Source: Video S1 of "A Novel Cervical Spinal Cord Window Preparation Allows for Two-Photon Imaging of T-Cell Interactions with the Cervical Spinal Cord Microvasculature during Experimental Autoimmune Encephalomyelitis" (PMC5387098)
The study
The authors develop a surgical window over the cervical spinal cord (vertebrae C2 to C5) of living, anaesthetised, ventilated mice. They use it to film immune cells and small blood vessels during experimental autoimmune encephalomyelitis (EAE), a mouse model of multiple sclerosis.

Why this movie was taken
It is an example of what the window can record. The mouse (C57BL/6 background) was at EAE onset, day 14 after immunisation. CD4+ T cells from 2D2-GFP mice, whose T-cell receptor recognises the myelin peptide MOG35-55, were activated in vitro and injected through a carotid catheter before imaging. Green: GFP in the transferred T cells. Red/orange: vessel walls, labelled with an injected Alexa Fluor 594 anti-endoglin antibody. The large vessel across the middle is the dorsal vein; post-capillary venules drain into it. Single panel, 400 × 400 µm field, 9 z-planes 4 µm apart, depth 59–91 µm. One frame every 20 s for 20 min; clock at top right. Scale bar 50 µm.

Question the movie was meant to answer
How do the transferred T cells behave in these vessels over 20 minutes?

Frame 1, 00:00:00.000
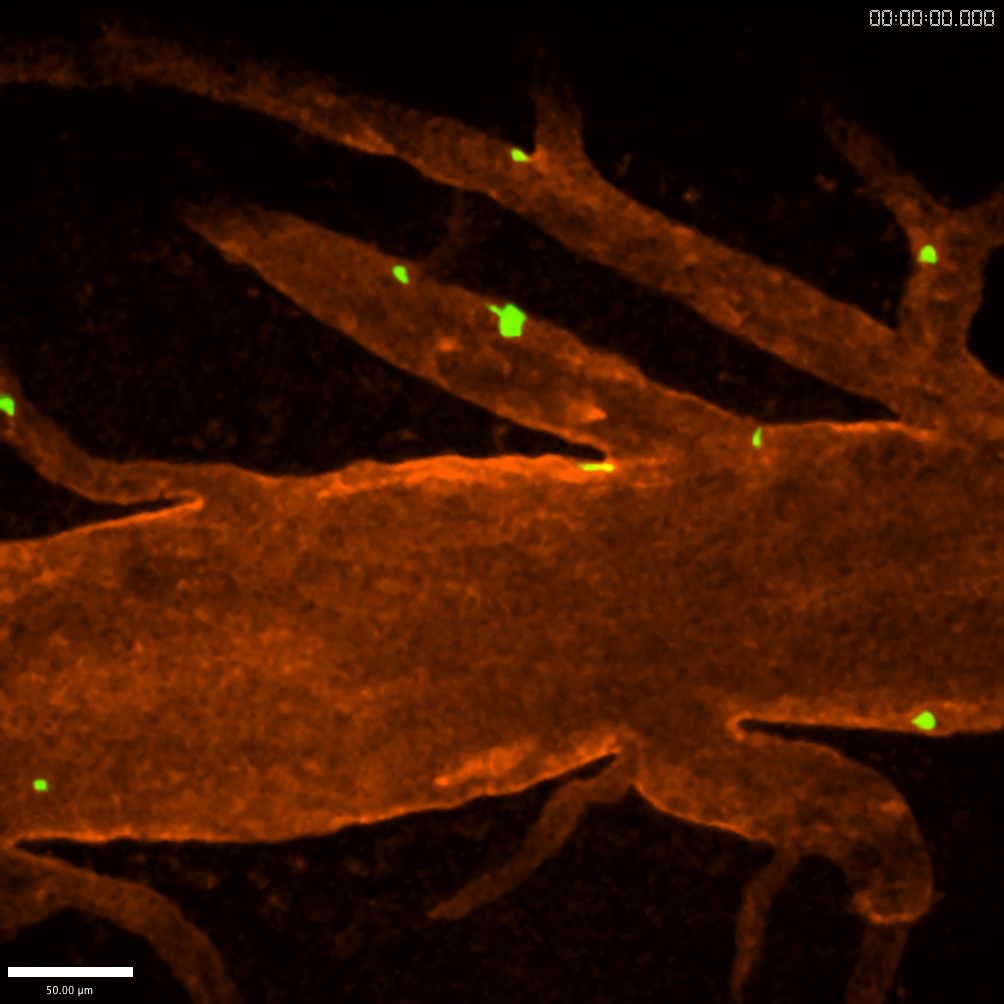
The system is the drainage side of the cervical cord circulation: post-capillary venules carry blood into the broad dorsal vein, and their endothelium decides which passing leukocytes are held. In other EAE work, inflamed venular endothelium displays more VCAM-1 and ICAM-1, which T-cell α4 and LFA-1 integrins bind. A T cell can then go from tethering or rolling to firm arrest, crawl in search of an exit site, and cross the wall or let go. The movie probes how far along that sequence activated, myelin-specific 2D2 T cells get in 20 minutes at disease onset.

Endoglin staining outlines continuous venule and vein walls, and about nine GFP signals lie on or within these vessels, with none clearly out in the tissue. Most of the T cells are compact and well resolved, several against a venule wall or near a branch point, so they are probably already adherent or moving slowly. One larger cell in a venule extends a short process, as a crawling cell might, though it could be two cells touching. The thin GFP streak where that venule meets the vein may be a cell swept past during scanning, or a flattened adherent one. Because the planes appear to be merged, luminal position remains an inference, and a single frame cannot separate arrest from crawling.

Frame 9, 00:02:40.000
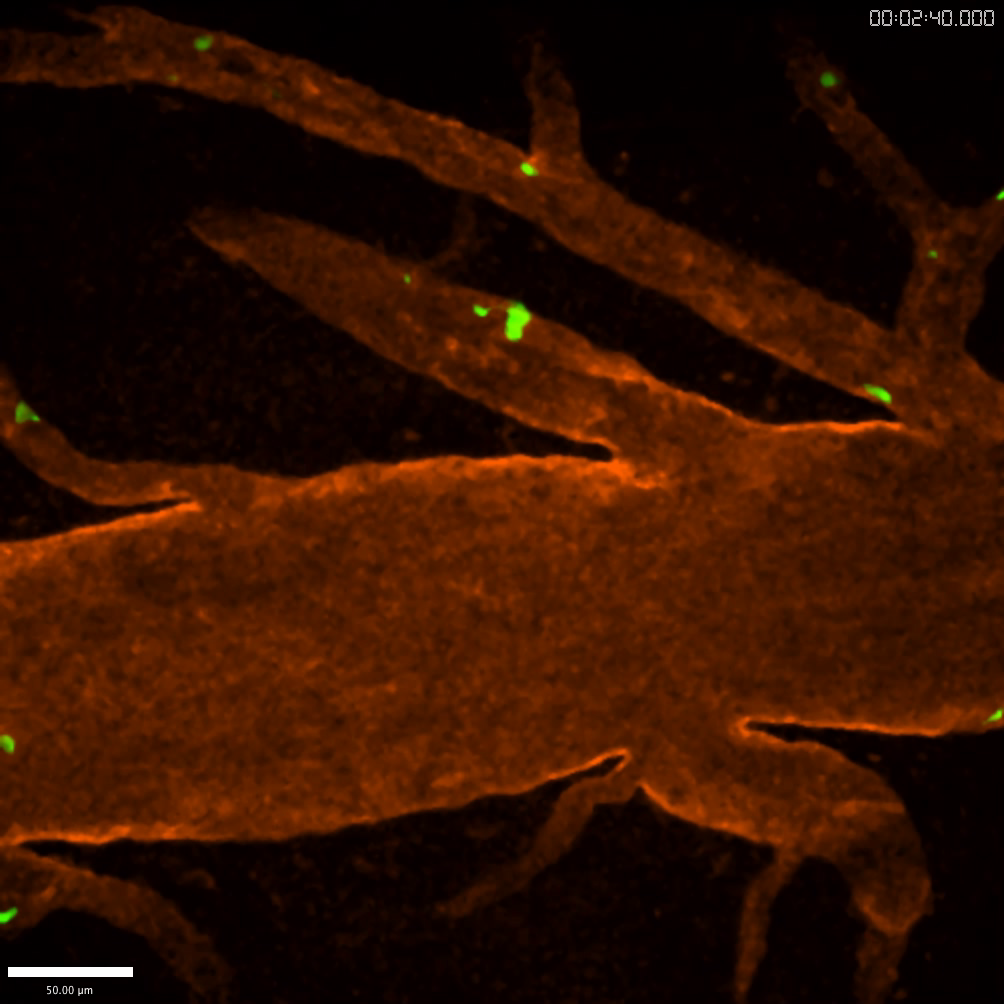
The T cells have split into arrested and crawling cells, and the crawlers share no single direction, so the vessel wall is holding some while others patrol. The large GFP signal in the middle venule stays in place while reshaping, consistent with firm integrin adhesion; the small signal beside it now looks separate, favouring a second cell over a process. Along the upper venule's lower wall a dim T cell covers about 32 µm toward the dorsal vein, around 14 µm/min. Further upstream in the same venule, another shifts about 8 µm the opposite way from 00:20 to 02:00, against the expected drainage. In the vein, one cell follows the edge for nearly 30 µm, about 11 µm/min, elongating on the way, while another covers roughly 20 µm across the vein in the opposite direction. Such slow, divergent paths suggest active, actin-driven crawling; rolling would be much faster and follow flow.

The streak at the venule-vein junction was not simply a passing cell: it rounded up, was held until 00:40, then faded. A neighbour held on past two minutes before disappearing. Either may have detached or left the imaged depth, since attached cells elsewhere dim and return between frames. No T cell is clearly outside a vessel.

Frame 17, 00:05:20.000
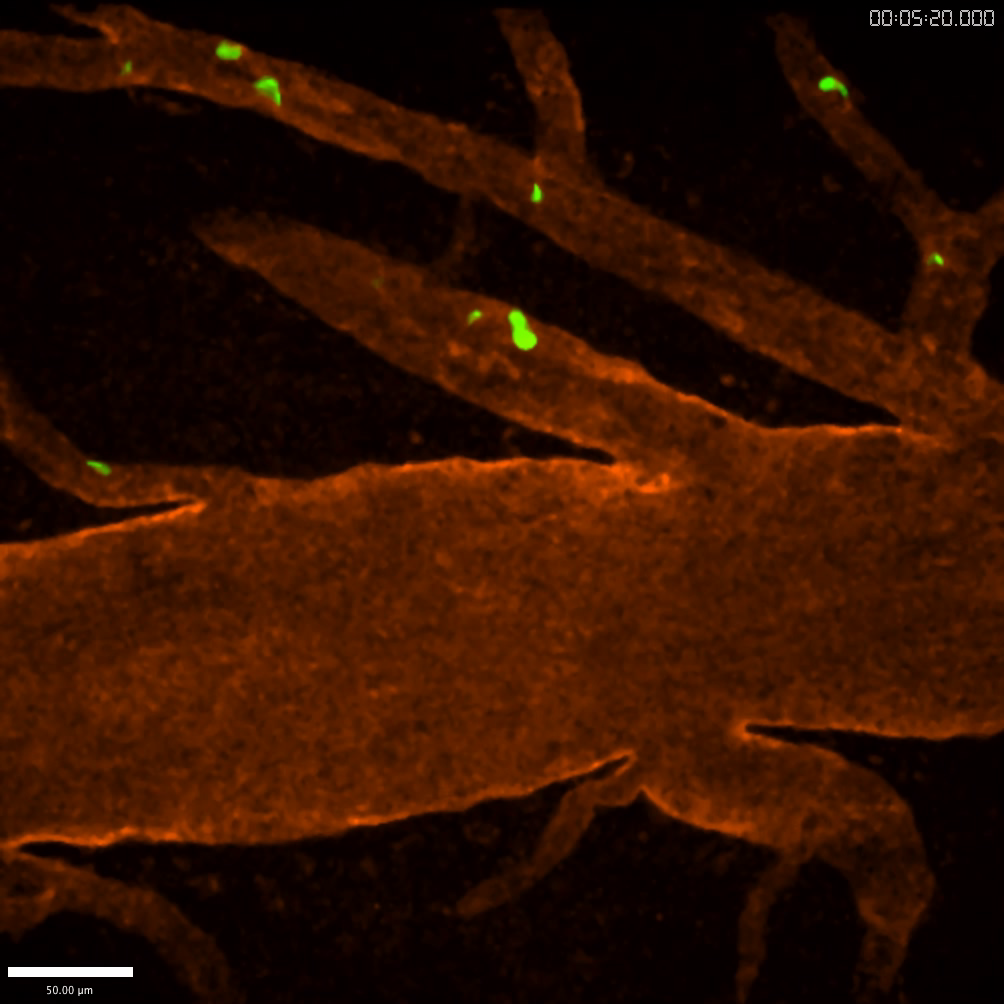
The T cells are still sorting into holders and crawlers on the luminal side, and some crawlers now reverse. In the vein, the T cell that had been crossing turns back and travels about 14 µm the other way by 05:00, so one of its two legs must have run against the flow unless flow itself reversed. In the upper venule, the upstream-moving cell reaches about 15 µm from its start by 04:40, then begins to return; it is dim in between, so its identity is probable. Shear alone therefore does not set direction. In other work, encephalitogenic CD4+ T cells crawl on this endothelium preferentially against flow (PMC3560242).

One cell follows its venule around the bend toward the dorsal vein for about 36 µm, steadily at 13-14 µm/min, far too slowly for rolling. At the small branch mouth, another creeps only about 3 µm until 04:20, then stretches and moves about 8 µm into the main venule within 40 s, as if switching from near-arrest to crawling. The lower-wall crawler goes another 11 µm to the upper venule-vein junction, then is lost after 03:40.

The large signal in the middle venule stays anchored but rounds up, then becomes two-lobed with a narrow waist, favouring two adherent cells in contact. None has clearly crossed the wall.

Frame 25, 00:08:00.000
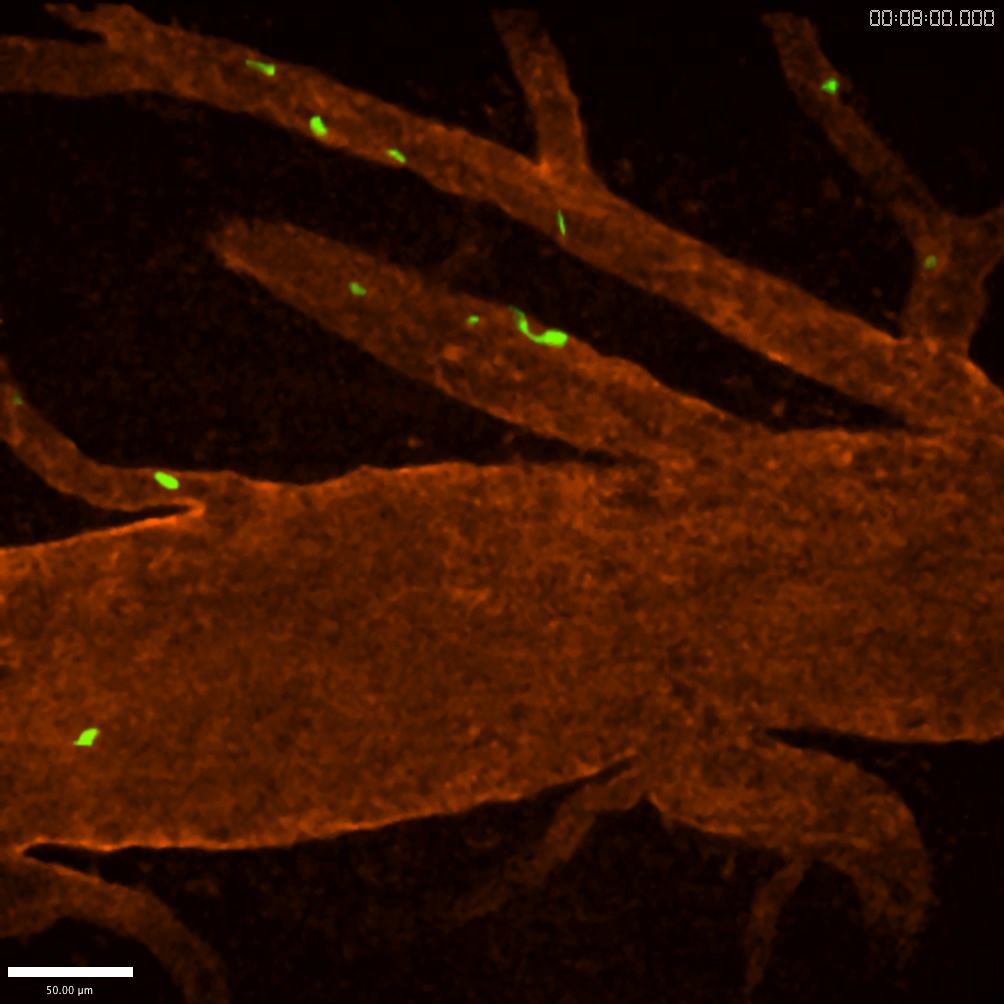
The T cells keep crawling and pausing on the vessel wall, and they move both with and against the expected drainage, so their motility is adhesion-supported and not simply pushed by shear. In the venule at the left of the dorsal vein, one T cell covers about 26 µm by 07:00, around 15 µm/min, then stalls just short of the vein mouth. Local adhesion probably stops it, though chemokine or antigen cues cannot be told apart here. In the upper venule several T cells advance toward the vein: the one that earlier went upstream now covers about 24 µm downstream at 9 µm/min, and the one past the branch mouth becomes thin and drawn out. In the middle venule, by contrast, a small T cell that held its place until about 04:20 has moved about 18 µm away from the vein, roughly 5 µm/min. In the right-hand tributary two cells stay put.

The large signal in the middle venule stretches along the wall to about 24 µm, its bulky front joined to its old anchor point by a thin strand. A single polarised cell with a trailing uropod could look like this, so two cells is not certain.

In the vein, the T cell that turned back crawls about 19 µm from 05:40 to 08:00, about 8 µm/min; it is invisible in some frames, probably through depth shifts. No T cell has clearly left a vessel.

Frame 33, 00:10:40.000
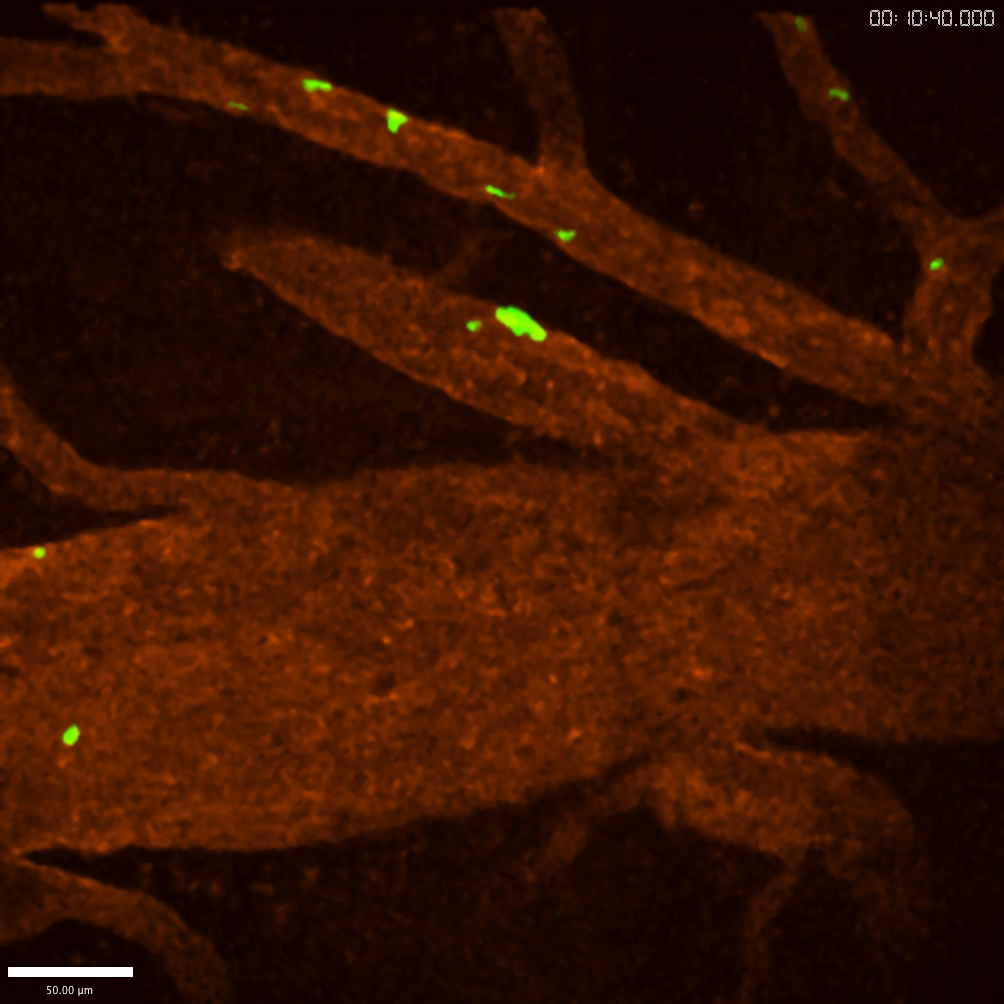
The upper venule now shows how differently the same endothelium holds neighbouring T cells. Four crawl toward the dorsal vein at about 8, 8, 12 and 16 µm/min, while the cell past the branch mouth contracts from its drawn-out shape and shifts only about 4 µm. Because they share one vessel, local adhesion and each cell's integrin activation probably matter more than flow alone.

In the middle venule, the large signal separates into two bodies by 08:20; they touch at 08:40, stand apart again, then merge by 09:40 into a broad mass over 20 µm long at the old anchor point. This favours two cells meeting again, although a strand too thin to detect could join them. The small neighbour stays put throughout, while the cell that had crawled away from the vein is no longer seen.

The T cell stalled near the left venule's mouth is gone by 08:20, so that stop was temporary; it probably detached, though a depth shift remains possible. In the vein, the T cell that had been crawling rounds up and moves only about 6 µm, so a crawler can settle there too, and a second T cell appears near the vein's edge at 08:40. The vein's fading endoglin at one end probably reflects focus, not endothelial change. No T cell has clearly left a vessel.

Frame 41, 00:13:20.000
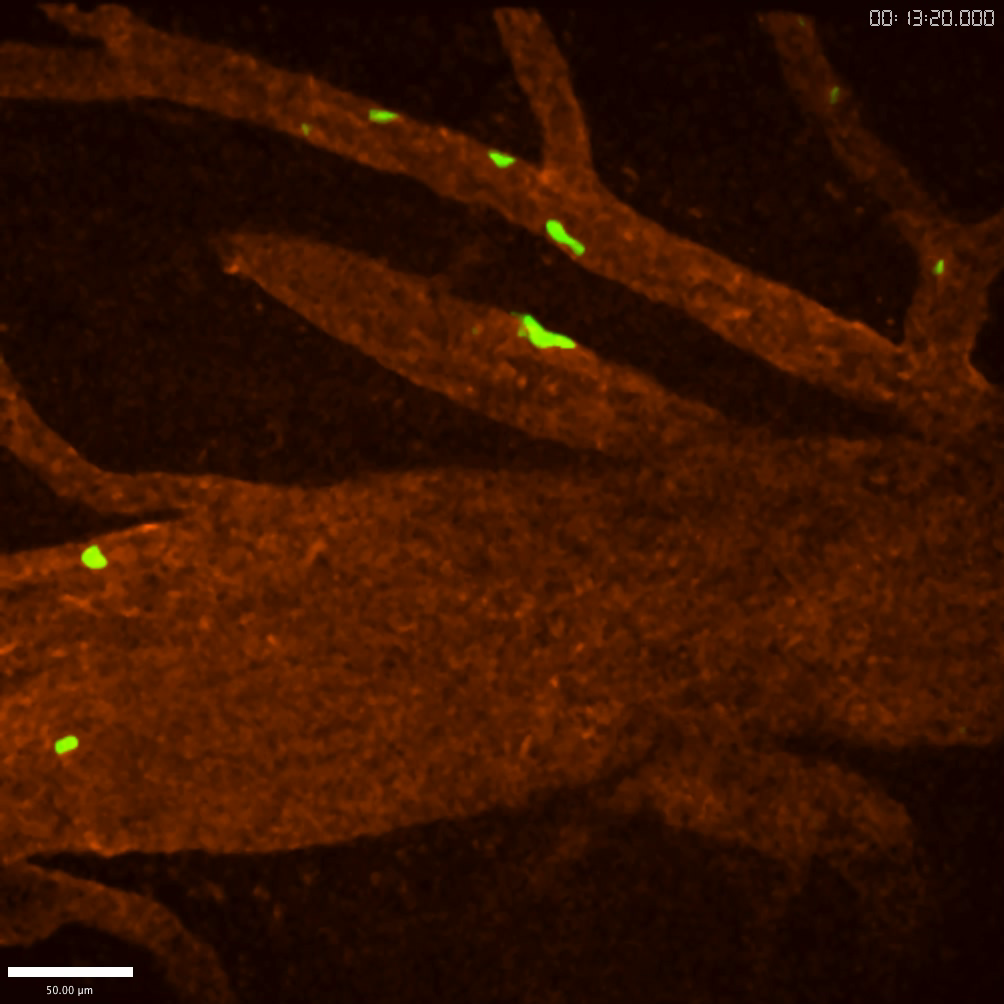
The T cells in the upper venule are still crawling, and their speed now looks variable within one cell as well as between neighbours. The cell approaching the branch mouth averages about 16 µm/min, slowly at first, then roughly 26 µm/min after 12:20, while the one behind it averages 10 µm/min. A newcomer enters upstream by 11:40 and covers about 30 µm in 80 s before it is lost. This fits rapid, actin-driven crawling with adhesion strength changing along the way.

Past the branch mouth, two separate T cells dim and disappear at 12:20, then one signal about 15 µm long stands near the leading one's position. The follower probably caught up, though one elongated cell is possible. In the middle venule, the large signal finally shifts about 10 µm toward the vein, led by a tapered front. Its outer margin lies 2-3 µm beyond the endoglin edge, a distance that blur could explain, so a process into the wall is possible but unproven. Its small neighbour is barely detectable but still in place, so dimming is not detachment.

In the vein, one T cell stays arrested while changing shape. The one near the edge is lost after 11:00; a cell seen about 14 µm further along at 12:40, probably the same one, rounds up there. No T cell has clearly left a vessel.

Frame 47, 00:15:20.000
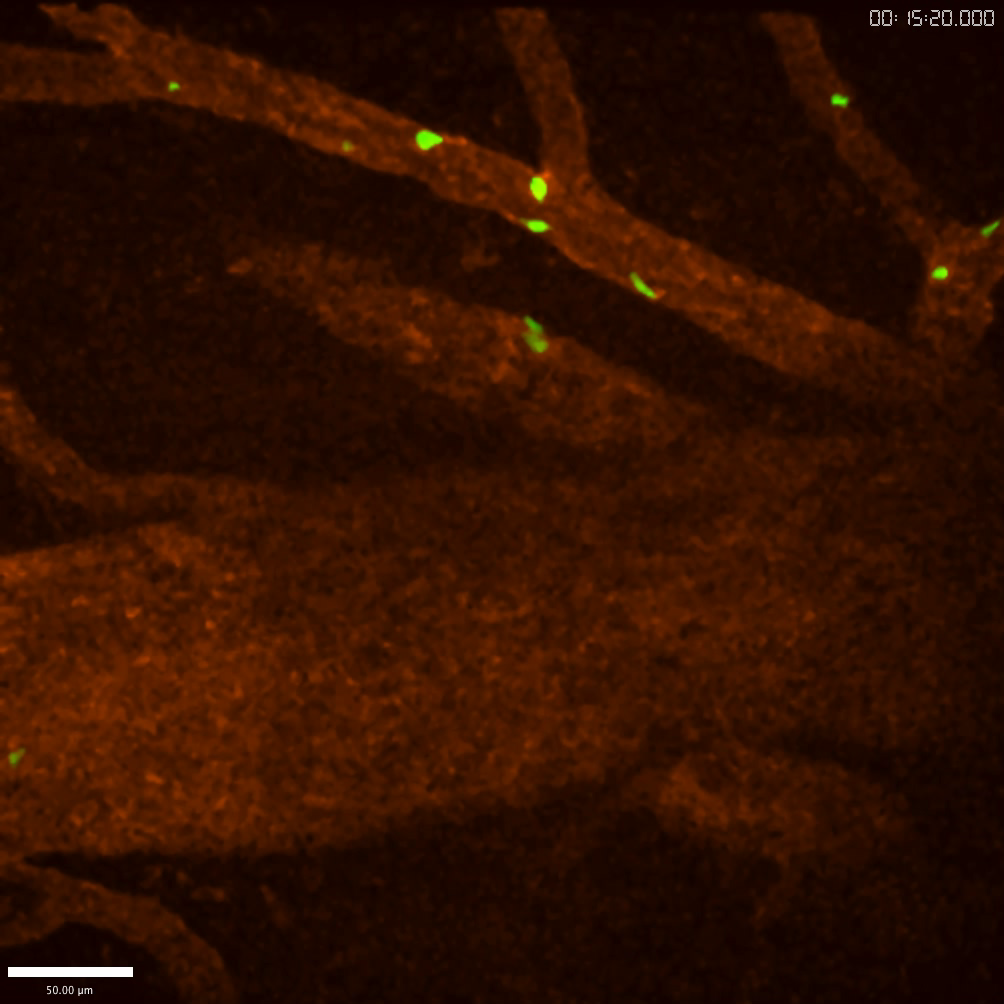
The upper venule's endothelium is holding one T cell of a touching pair while the other crawls on, which supports strong cell-to-cell differences in adhesion. The long signal past the branch mouth separates by 13:40, confirming two cells: the leader covers about 25 µm at 15 µm/min, while its follower stays within about 6 µm of its place. The cell that had sped up toward the branch mouth now settles there after 14:20, probably by firmer integrin adhesion. Behind it, another crawls slowly, then jumps nearly 10 µm in 20 s.

In the vein, the arrested T cell resumes crawling, so that arrest was reversible. It goes about 20 µm away from the upper-venule junction at 10 µm/min, retracing the course it took before 08:00. Unless flow itself reversed, one of those two legs ran upstream. The other vein cell fades by 14:00, with release or depth shift unresolved.

The large middle-venule signal withdraws its front, so its earlier advance was temporary. Its late dimming accompanies weaker endoglin and probably reflects focus. The tributary pair stays put, a newcomer appears at the tributary's side branch from 15:00, and no T cell has clearly left a vessel.

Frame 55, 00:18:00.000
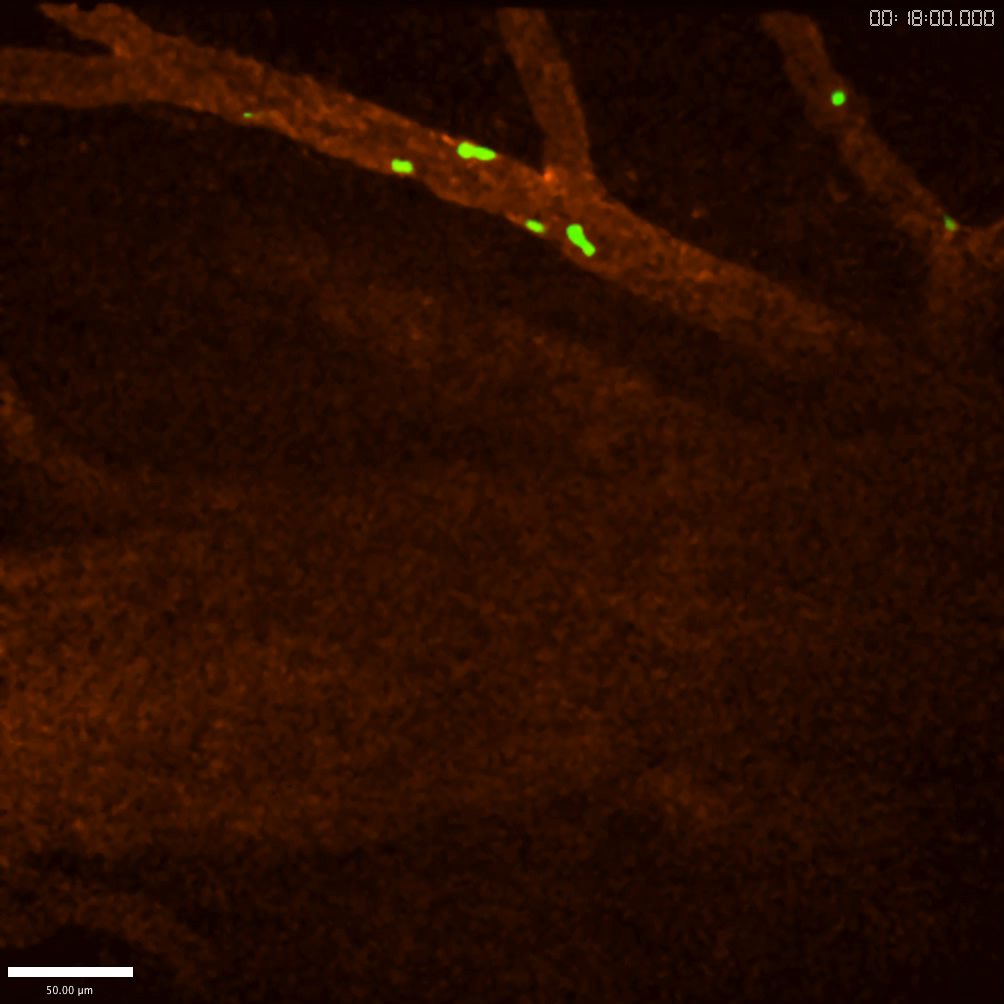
The T cell stopped at the branch mouth resumes crawling, so that arrest too was reversible. It stretches by 15:40, then crosses the venule obliquely, with a pause, covering about 26 µm by 18:00. It ends beside the follower held on the opposite wall, which barely moves. Probably the first cell renews integrin adhesions at its front while the follower keeps its grip. Behind them, three T cells continue toward the dorsal vein at roughly 7, 9 and 12 µm/min; the nearest becomes a signal over 14 µm long, either one stretched cell or two touching.

In the right-hand tributary, one T cell remains arrested and the long-held lower cell fades in place. The newcomer from the side branch crosses about 12 µm to the junction by 16:20, then turns about 7 µm into the mouth of the other upstream arm, against the expected drainage, and pauses there.

The middle-venule signal and the upper-venule leader are lost by 15:40. The vein cell doubles back about 13 µm by 16:00, then is lost by 16:20. Vein and middle-venule endoglin also fade, probably through a focus shift, so these losses do not show detachment. No T cell has clearly left a vessel.

